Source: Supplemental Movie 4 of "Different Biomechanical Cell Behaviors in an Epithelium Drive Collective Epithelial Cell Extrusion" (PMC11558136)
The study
The authors grow epithelial cell lines together as flat layers in culture and ask how differences in the polarity kinase aPKCi, and in the mechanical properties of the cells, affect how the layer is organised.

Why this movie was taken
It follows a mixed layer of MCF-10A cells (human mammary epithelial line, wild type) and 20% MDCKII-GFP-aPKCi cells (dog kidney epithelial line with doxycycline-inducible GFP-tagged aPKCi, which overexpresses aPKCi). It is one of several mixing ratios tested; another movie uses 10%. Filming starts one day after seeding, in MCF-10A medium. Images are phase contrast only, in a single panel: there is no fluorescence channel here, and no label in the frames says which cells are which line. One frame every 10 min; 423 frames, so about 70 h if none were skipped. No clock is printed. Scale bar (white, bottom right) 100 µm.

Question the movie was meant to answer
How are the two kinds of cells arranged relative to each other at this mixing ratio, and does the arrangement or the shape of the cells change over time?

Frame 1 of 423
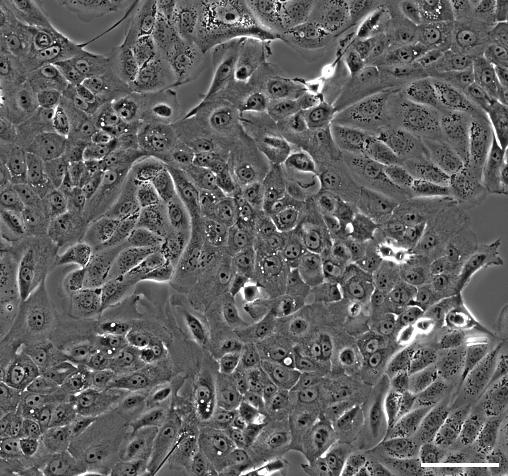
Two epithelial lines share this layer: human mammary MCF-10A cells as the majority and dog kidney MDCKII cells overexpressing GFP-aPKCi as about a fifth of those seeded. Each line normally spreads, divides and joins its neighbours through cadherin junctions coupled to contractile actomyosin. aPKCi, working with Par6, helps define the apical domain; in other epithelial sheets aPKC also restrains ROCK-driven contraction at junctions [PMC7954791]. Differences in adhesion, tension or motility between the lines could therefore decide whether they mix or separate, and which is stretched or squeezed.

One day after seeding, the layer is already segregated into patches. Cells with granular cytoplasm lie together in cohesive, smooth-edged islands, covering roughly a quarter of the field, while cells with clearer cytoplasm and prominent nucleoli surround them. Nothing here labels the lines, but in the study's labelled movie of a 10% mix the granular island is the GFP-aPKCi one, so these islands are very probably MDCKII. Clustering this early could reflect sorting, daughters staying together after division, or clumped seeding; one frame cannot separate these.

Some surrounding cells are stretched along island borders, as if wrapping them, and many island cells are elongated. The layer is not yet confluent, since bare gaps remain beside several islands, so cells still have room to spread. Bright, rounded pairs are probably dividing or newly divided cells, though some could be detaching or dying.

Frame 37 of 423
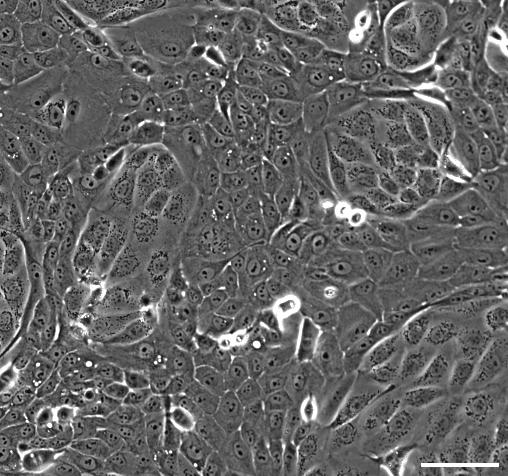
Over these six hours both populations spread into the remaining free space while staying apart. Surrounding cells cover the gap on the right by about 3 h and the upper one by about 5 h. The central-left island also expands, adding roughly half to its area by about 4 h as its cells flatten out and the notched lower edge facing bare ground fills in; it then narrows slightly. The sheet is now nearly continuous, and many surrounding cells meet along straighter, polygonal junctions.

With free space gone, the populations probably push and pull on each other directly. The islands remain cohesive and I see no clear exchange of cells across their borders, but they do not all respond alike. The upper-right island shortens along its long axis and rounds up, its cells becoming less elongated, whereas the lower-right island spreads behind a smooth, curved front lined by thin, stretched neighbours. Tension along the interface could smooth these edges, as could crowding from outside; phase contrast cannot tell which.

Some cells divide, judging by short-lived bright pairs. One small refractile body instead persists for hours, so it is more likely a dying cell or its remains.

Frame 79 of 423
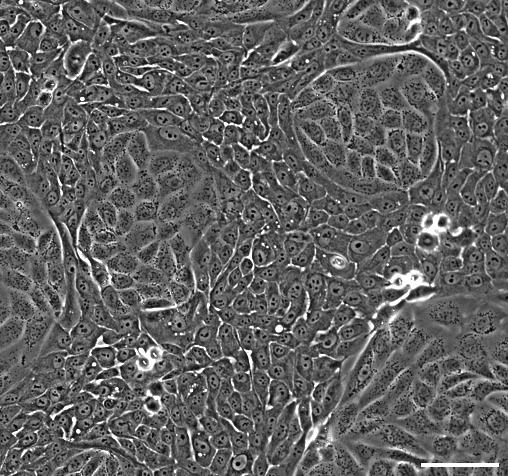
The layer now shifts from filling space to crowding. The surrounding cells, probably MCF-10A, become smaller and more tightly packed, and the very broad, flat cells at upper left give way to many small ones. Bright, rounded pairs keep appearing, so division probably drives much of this. The brighter cell borders suggest taller cells or deeper clefts between them, not necessarily stronger adhesion.

The islands stay distinct but deform. The central-left island narrows by about 2 h and refills its outline over the next few hours, its once elongated cells becoming compact and polygonal. The upper-right island stays rounded and grows modestly, while many lower-right island cells remain elongated, so shape depends on local conditions as well as cell type. Where the left and central islands approach each other, the cells between them are squeezed into a thin, stretched band, yet the islands do not merge.

The refractile body persists, now apparently within or on a cell, perhaps engulfed.

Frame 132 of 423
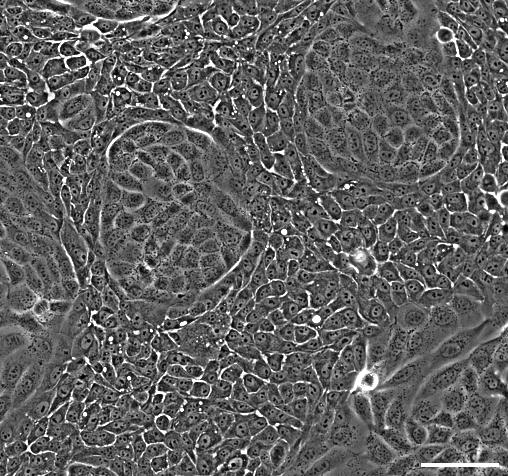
The islands now round up, grow and pack more densely, probably because cell division adds cells faster than interfacial tension or the crowded neighbours let the outlines expand. Over about 9 h the central-left island changes from irregular to broad and rounded and gains roughly a third in area. Rounded cells, probably mitotic, appear inside it and the upper-right island from roughly midway, and both then contain smaller, mostly polygonal cells. The upper-right island first elongates, then broadens, and appears to join the small island above as the stretched band between them disappears. If so, islands can coalesce once intervening cells withdraw. The left and central islands stay apart, and the cells between them become less severely squeezed.

The lower-right front is not simply advancing: surrounding cells push into it by about 4 h, then the island partly regains ground, leaving a jagged edge with elongated cells. This suggests a shifting force balance, with no clear mixing.

The cell carrying the persistent inclusion keeps it in a vacuole-like space, consistent with engulfment or entosis, and is bright and rounded at the end, perhaps dividing or dying.

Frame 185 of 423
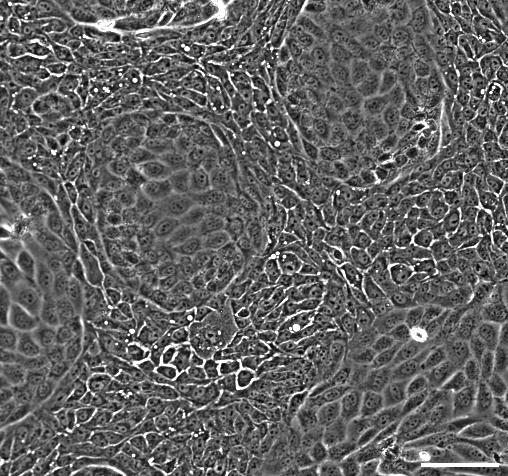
The islands keep growing and crowding inside while surrounding cells hold them apart. Over about 9 h the central-left island enlarges modestly into a smoother oval, and thin, curved neighbours line much of its rim, as expected if expansion and interfacial tension compress and align them. Its central cells now look broader and clearer than the small, granular cells near the edge. The island may be thicker or slightly domed, but a focus difference could contribute.

The lower-right island regains a coherent front within about 3 h, first with broad, flat edge cells. It then advances only slightly while more numerous, compact cells fill it. This fits proliferation outpacing expansion, although some cells stay elongated. The left island smooths too, yet the squeezed band still prevents merger.

The upper-right island shifts slightly toward the central island. Late on, bright clefts and dark, shrunken-looking cells appear along its lower-right margin, possibly local contraction, extrusion or death. I still see no clear mixing.

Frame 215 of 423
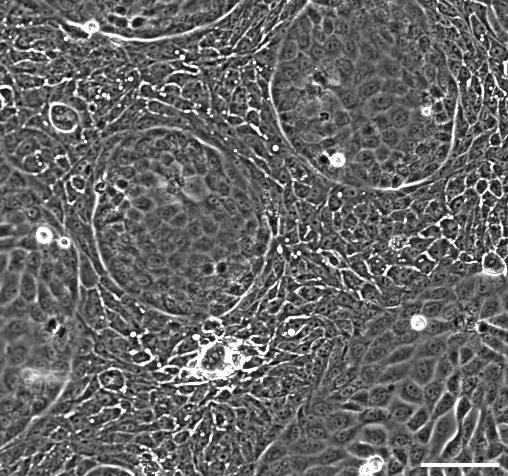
The central-left and upper-right islands now become rounder and more crowded without gaining much ground. Over these 5 h the central island's outline stays nearly constant while the broad cells in its middle give way to smaller polygonal ones. Short-lived dark, often paired spots inside both islands are probably dividing cells rounding above the focal plane, though some could be dying. The sharper, brighter rims suggest thicker, steeper-edged islands, as expected if proliferation is confined by interfacial tension or by the neighbours wrapped around them.

The upper-right island now appears to lose cells along its disturbed margin. A cell near its lower rim contracts into a dark, shrunken profile by about 40 min and is a bright body 10 min later, and the clefts close by about 1 h. They reopen along the right margin at about 2 h, a second bright body appears there by about 2 h 20 min, and the clefts close again. Both bodies persist over an intact sheet, which fits repeated extrusion and resealing; whether the cells were still alive is not visible.

Below the central island, a large, flat granular cell shrinks in the last hour or so into a bright, rounded mass surrounded by stretched neighbours. It may be entering mitosis or dying. The lower-right island edges forward, its cells still partly elongated, and the squeezed band still separates the left and central islands.

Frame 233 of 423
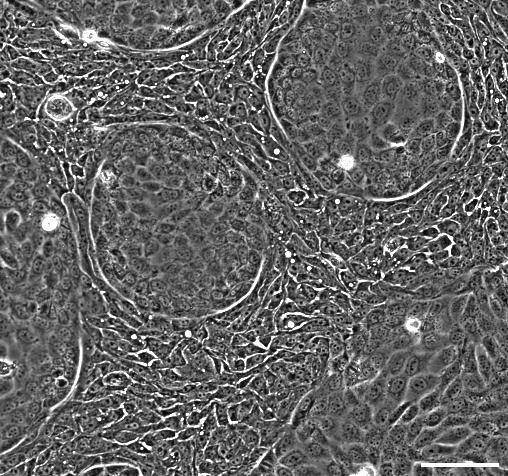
The left and central islands now flatten the band between them further, yet still do not merge. Over these 3 h the left island's border becomes a smoother, sharper curve, and the cells caught between the two rims are drawn into slender, parallel strips about 100 µm long, with a rounded end visible by about 1 h. Expansion from both sides could compress them, while their own tension or adhesion may help keep the islands apart.

The upper-right island gains ground modestly, whereas the central island's outline barely changes. Small polygonal cells remain packed inside both. The lower-right island straightens its upper edge, but many of its cells stay elongated, so rounding and compaction are still uneven between islands.

Below the central island, the bright rounded mass is very probably a large cell in mitosis. It rounds fully by about 20 min, splits into two touching bodies by about 40 min, and by about 80 min two smaller flat cells lie side by side in its place while the stretched neighbours relax. Surrounding cells therefore still divide in this crowded layer, by pushing neighbours aside as they round.

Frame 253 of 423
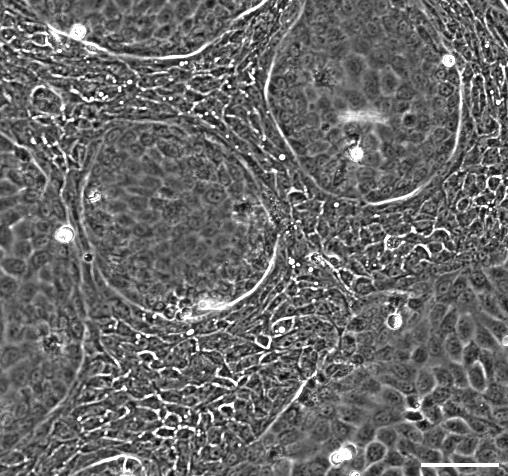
The central island now widens sideways by roughly 10% over about 3 h, squeezing the cells between it and the left island into an even narrower band. Its top and bottom barely move, so growth here is directional and its outline becomes slightly broader than tall. The trapped strips thin steadily; their rounded end tapers and is no longer distinct by about 2 h. They remain as a continuous layer between the rims, so the islands still do not merge. A small dark vesicle appears in the band at the end, possibly a vacuole or a fragment of a dying cell, but one frame cannot tell which.

The upper-right island hardly changes in outline. The lower-right island edges forward along its left front, and many of its interior cells become shorter and more polygonal, with brighter borders. This suggests that packing and rounding are beginning to catch up there, probably through division, though late focus drift also alters border contrast.

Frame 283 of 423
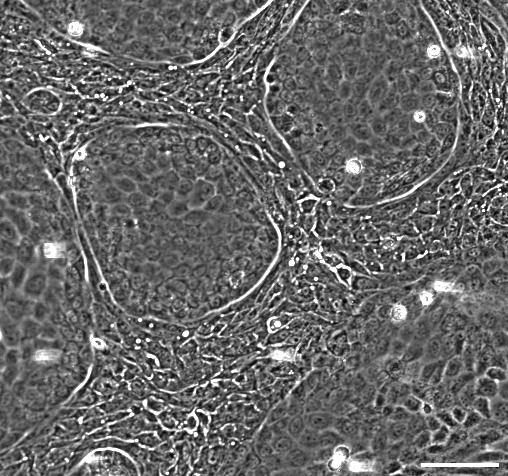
The left and central islands pinch the band between them until their rims almost meet, but two separate borders remain, so I still see no merger. Over these 5 h the central island's upper left flank bulges toward its neighbour while its lower left flank gives way, and the left island advances on that lower side. The shared boundary therefore tilts, suggesting that pressure or tension varies along it.

The dark vesicle persists and slides steadily about 40 µm along the band, away from the pinch. Unlike the nearby bright specks, which barely move, it is probably carried by band cells being drawn or squeezed out endwise; it could be a vacuole or an engulfed fragment. A bright, rounded cell attached to the left rim is gone by the end, probably detached.

The upper-right island's outline hardly changes. The central island shows transient dark spots, probably mitoses, with little net expansion, while the lower-right island continues to compact unevenly, keeping some elongated cells.

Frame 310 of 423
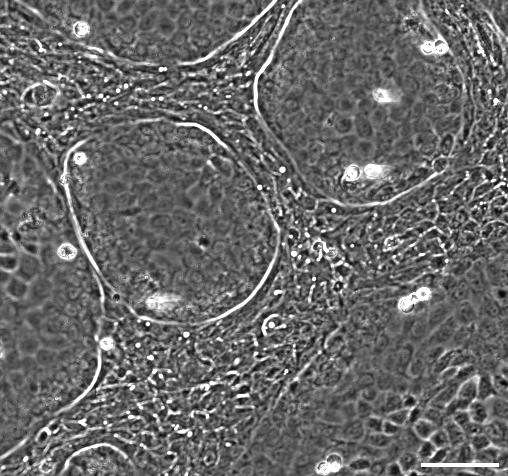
The left and central islands now seem to have squeezed out the cells between them along much of their facing flanks. The two rims close from above and, by about 3 h, read as a single bright border. The dark vesicle slides roughly 20 µm further toward the lower opening, where a small wedge of band cells remains, supporting endwise expulsion. Even so, a sharp cleft still divides the islands, so this looks like contact without fusion. A very thin overlapping layer could also remain there, unresolved by phase contrast.

The upper-right island remodels its lower-left corner: the broken, angular margin becomes one continuous curve within about 3 h, and its left flank bulges slightly outward. Interfacial tension and internal pressure could both produce this. The lower-right island keeps a similar front and remains unevenly compacted.

A bright round body on the upper-right island persists for the whole 4.5 h, favouring a shed or dying cell over a mitosis.

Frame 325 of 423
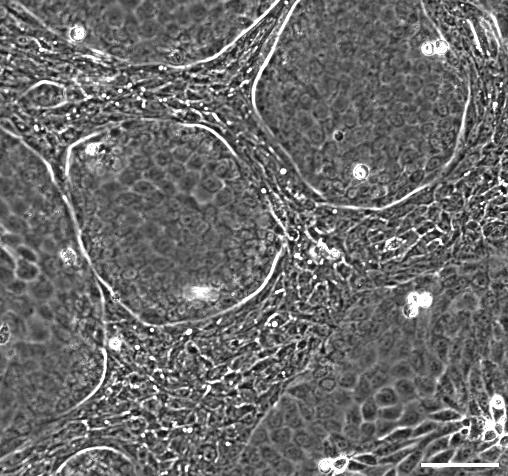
The lower-right island, already unevenly packed with open clefts around some cells, now strains sharply as its cells pull toward two local foci. Bright, compact cells gather at one focus by about 70-100 min and at a second by about 2 h, and cells between them become long, thin and aligned, with bright clefts opening along their sides. Neighbours drawn radially toward a point suggest strong local contraction, perhaps around extruding or dying cells, or partial tearing under tension; both foci lie near the edge of view, so the trigger is unclear. Closer to the front, cells stay broad and polygonal, so the strain is local, interrupting rather than reversing compaction.

The left and central islands hold their contact. A single border persists between open forks, and the dark vesicle stops sliding at the lower fork, suggesting that squeezing-out has largely stalled. The border still shows no fusion. The central island's right flank sharpens into a corner, perhaps pulled or pinched by the strained cells beside it, while the upper-right island's outline changes little.

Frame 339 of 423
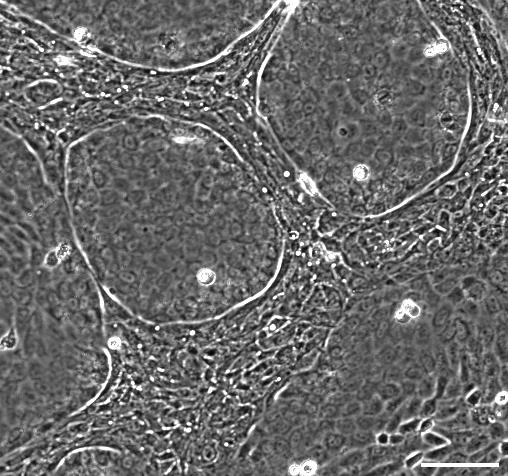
The lower-right island now releases much of its strain. Within about 50 min most of the long cells leading to the lower focus lose their stretched outlines, and the bright cluster at the other focus shrinks to a few cells. A broad, fairly even layer reappears, although compact cells with open clefts persist nearby, so recovery is incomplete. Cells probably respread once local contraction or attachment gave way. The bright pair at the lower focus shifts roughly 40 µm, which suggests it was only loosely attached and is unlikely to have been a contractile anchor.

The central island's pinched right corner smooths into a curve within about 50 min, consistent with tension along its rim once the local pull eased. Its contact with the left island persists without visible fusion.

On the upper-right island's lower-left rim, a bright, spindle-shaped body becomes clear by about 2 h, possibly a squeezed or detaching border cell, or lodged debris. Inside this island, one small, round dark spot keeps its size and drifts only slowly for the whole interval, as it has for hours, so it is a vacuole or inclusion, not a mitosis. Other, granular dark cells appear late and could be dividing. The outline changes little.

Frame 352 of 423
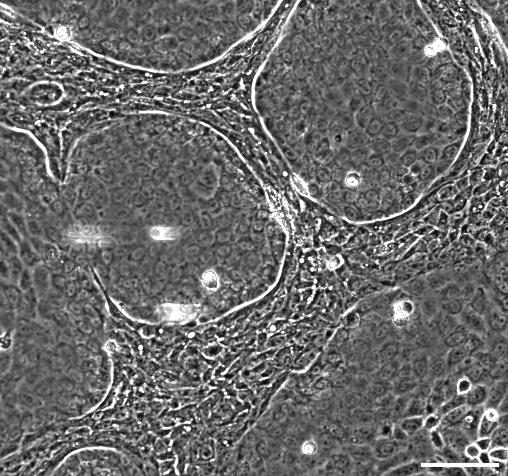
The left and central islands now begin to fuse. Their shared border thins by about 1 h, breaks by about 1 h 40 min, and by the end is lost over roughly 120 µm, leaving a continuous-looking cell sheet between two forks. Other island rims stay sharp, so defocus alone is unlikely to explain it. Probably the last intervening cells were squeezed out, letting like cells form shared junctions and dissolve the interfacial cleft; phase contrast cannot show the junctions themselves. The stalled contact was therefore a step toward coalescence, not a stable boundary. Cells still wedge into both forks, which could now zip outward.

On the central island's right flank, granular cells facing the upper-right island are drawn into bright, parallel strips from about 1 h, suggesting compression or tension there. The lower-right island's front becomes sharper but keeps a step, so tension has not yet straightened it. Rounded cells with star-shaped clefts gather again near its lower edge by about 1.5 h, so its local strain or cell loss has recurred.

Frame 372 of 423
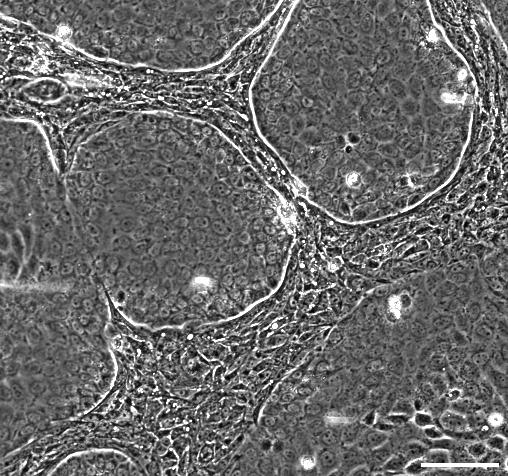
The left and central islands consolidate their fusion. The joined sheet persists for the whole 3 h 20 min, confirming that the opening was not a brief focus effect. The lower fork retreats by about 25-30 µm. Rounded, dark bodies sit at its tip from about 1 h 20 min, look paired for a time, and are gone by the end. They could be trapped cells or remnants being withdrawn or shed, or a cell dividing beside the tip, so their link to the retreat is uncertain. The upper fork barely moves, and a faint seam below it becomes clearer late, so a residual ridge or thin layer may remain. Fusion is therefore extending mainly from below, rather than zipping outward at both forks.

The central island also bulges slightly rightward, further narrowing the cell band separating it from the upper-right island. The compressed cells there stay bright and tightly packed, but both rims remain distinct, so these islands have not joined.

The lower-right front loses its jagged step, as expected if tension smooths it. Away from it, clefts persist around compact or elongated cells, so repacking remains incomplete.

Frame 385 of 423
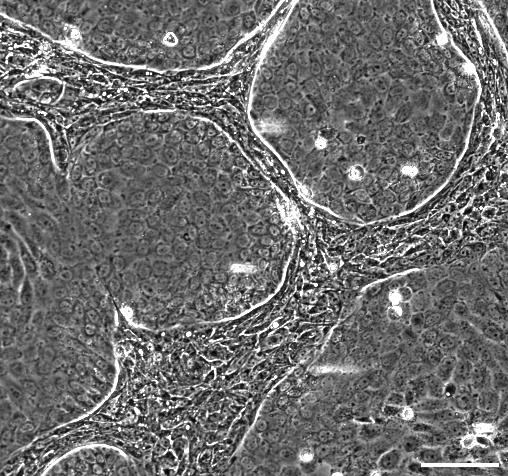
The crowded islands now appear to shed cells while keeping their outlines nearly constant. In the upper-right island, one dark cell becomes a compact bright body by about 70 min and stays that way. Another turns star-shaped, with neighbours drawn toward it, then brightens and rounds above a resealed sheet by about 2 h. That sequence fits extrusion, which crowding or apoptosis can trigger in other epithelia; these frames cannot show whether the cells were alive. At least some dark spots I called probable mitoses were therefore probably cells on their way out.

The lower-right island's star-shaped clefts largely close over the same period, leaving elongated cells and a few bright bodies, consistent with loss followed by repacking. Its front becomes more continuous.

The left and central islands stay fused. The lower fork retreats by roughly another 20 µm as a bright body emerges beside it, possibly another extruded cell, while the upper fork barely moves. The band beside the upper-right island still prevents that merger.

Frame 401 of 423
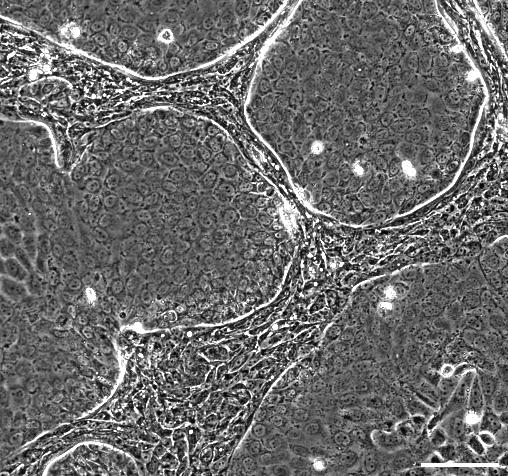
The left and central islands keep zipping together from below. Beside the lower fork, on the left island's side and about 20-25 µm from the fork's edge, a cell contracts into a dark, shrunken profile by about 50 min and becomes a bright body 10 min later, left sitting over a continuous sheet. The fork itself still shows at that moment; it then blunts and retreats, by roughly 40 µm in all. The sequence fits extrusion close to the closing seam, but whether the lost cell was a trapped band cell or an island cell is unclear. The upper fork, still filled with band cells, barely moves.

The island above the central one bulges down to a blunt point, narrowing the band between them from about 50 to 37 µm without contact.

In the lower-right island, the closed clefts reopen from about 1 h 50 min, as cells stretch into large triangles between compact neighbours. Nearby, a dark cell carrying a bright vesicle rounds into a bright-rimmed body by the end, fitting extrusion or death. Repeated cell loss may strain this layer, or tension may drive both. Short-lived dark cells in the upper-right island vanish without obvious shed bodies, so some may still be mitoses.

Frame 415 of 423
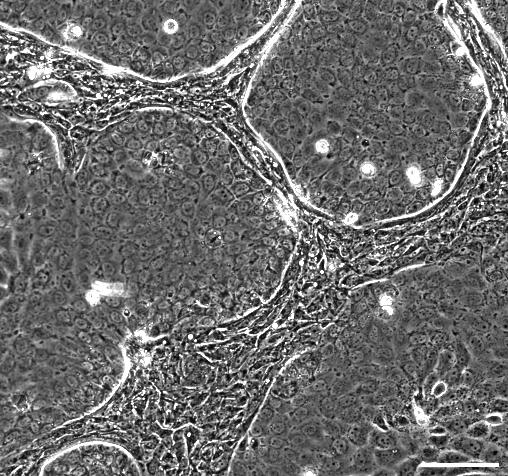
Cell loss from the upper-right island becomes easier to follow. Near its lower-right flank, a cell contracts into a dark, bright-rimmed profile by about 50 min and becomes a compact bright body by about 70 min. A second ring-shaped cell appears at the lower rim by about 90 min and condenses within 30 min. Both bodies remain, and the sheet beneath has no lasting gap, which fits rapid extrusion and resealing, probably under crowding, though death may come first. A dark, granular cell in the upper central island appears at about 70 min and by 2 h looks like two dark bodies side by side, so it may be dividing.

In the lower-right island, the large triangular cells collapse toward one bright focus by about 90 min and many clefts then close, another round of strain and repacking.

Fusion of the left and central islands now pauses: the lower fork barely retreats as bright material accumulates in the wedge behind it, perhaps trapped or dying band cells. The central island's lower rim becomes fainter and more broken, so its interface is not steadily smoothing, though focus may contribute.

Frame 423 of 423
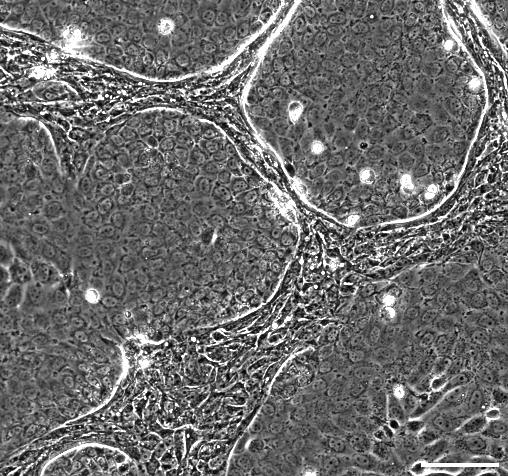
The two populations end the movie, about 70 h in, still segregated, while cells inside the islands keep turning over. In the upper central island, the two adjacent dark bodies fade over about 60 min and leave no shed body, which favours division, although small bright clefts still mark the spot at the end. A second dark cell appears to the lower left by about 30 min and looks two-lobed at 70 min, perhaps dividing, while a third, near the island's middle, stays dark with a bright edge, its fate unresolved. A bright teardrop body appears suddenly on the upper-right island, either extruded or settled from the medium.

The left island now opens clefts around dark, compact cells near the view edge, as the lower-right island stretches again around its shifting foci. Local strain thus recurs within islands.

Neither fork advances, so fusion remains partial; the lower-right front fades at its upper edge, though focus changed too. Island cells now cover about 70% of the field, against roughly a quarter at the start. Overall, like cells coalesce slowly while borders prevent mixing.

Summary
Two epithelial lines stay segregated while dividing into a confined layer, so growth becomes crowding, and tension at the interface or pressure across it probably shapes the borders. At the start, cohesive islands of granular cells, very probably MDCKII, lie among clearer MCF-10A cells. Both spread into free ground until most gaps close by about 6 h, and the surrounding cells pack into small polygons by 13-30 h. Islands then round and compact, acquiring smooth, sharp rims by about 50 h, although the lower-right island lags and strains repeatedly. As islands expand, they flatten the intervening cells into narrow, aligned bands. The upper-right island probably joins a small island above it at about 20 h. The left and central islands squeeze out most of the cells between them (about 39-51 h), hold a single border for several hours, then lose it at about 58 h. Their fusion extends mainly from below and is still partial at 70 h. From about 31 h, some island cells become compact bright bodies above a resealed sheet, which fits extrusion; crowding alone can trigger this in other epithelia [PMC12571905].

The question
The movie answers the arrangement partly and the shape change fairly clearly. The presumed minority forms separate, cohesive islands within a continuous matrix of the other line (frame 1). These become large, smooth-edged domains separated by bands, with no clear mixing (frames 185, 310, 423), and two of them merge late (frames 349-372). Most island cells change from elongated to small and polygonal. Surrounding cells change from broad to small and polygonal (frame 79), and those caught between islands become thin strips parallel to the borders (frames 233-423). Nothing labels the lines here, but in the study's GFP movie of a 10% mix the granular island is the GFP-aPKCi one. Since segregation precedes filming, its origin is unseen. Without a matching mix lacking the extra aPKCi, its role cannot be judged.

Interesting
1. Island cells cover roughly a quarter of the field at the start and about 70% at 70 h, compressing their neighbours. Faster division need not be the only cause: in the study's mitomycin-treated 10% mix, an island roughly triples its area in about 35 h as its cells become very large and flat, so island cells can gain ground by spreading. Here they end up small, so division must supply the numbers. I am confident of the expansion, less of how spreading, division and pressure share it. Nuclear labels for each line, with division and death counts in mixed and pure cultures, would help.

2. Fusion follows a stalled contact, and the forks behave differently: the lower retreats, with cells apparently lost beside it, while the upper stays filled with band cells and barely moves. Removing the last intervening cells may be rate-limiting. I am only moderately sure, because the cells lost beside the lower fork could belong to the islands. Confocal imaging of labelled lines with E-cadherin, plus laser ablation of trapped cells, would test it.

3. Star-shaped clefts repeatedly open and close in the lower-right island; similar, briefer ones appear in the upper-right and central islands, and late in the left one. Local contraction, cell loss or tearing could cause them, and extrusion may be either trigger or result. I am unsure of the order. Caspase and myosin reporters with traction-force imaging, then blebbistatin or caspase inhibition, could resolve it.

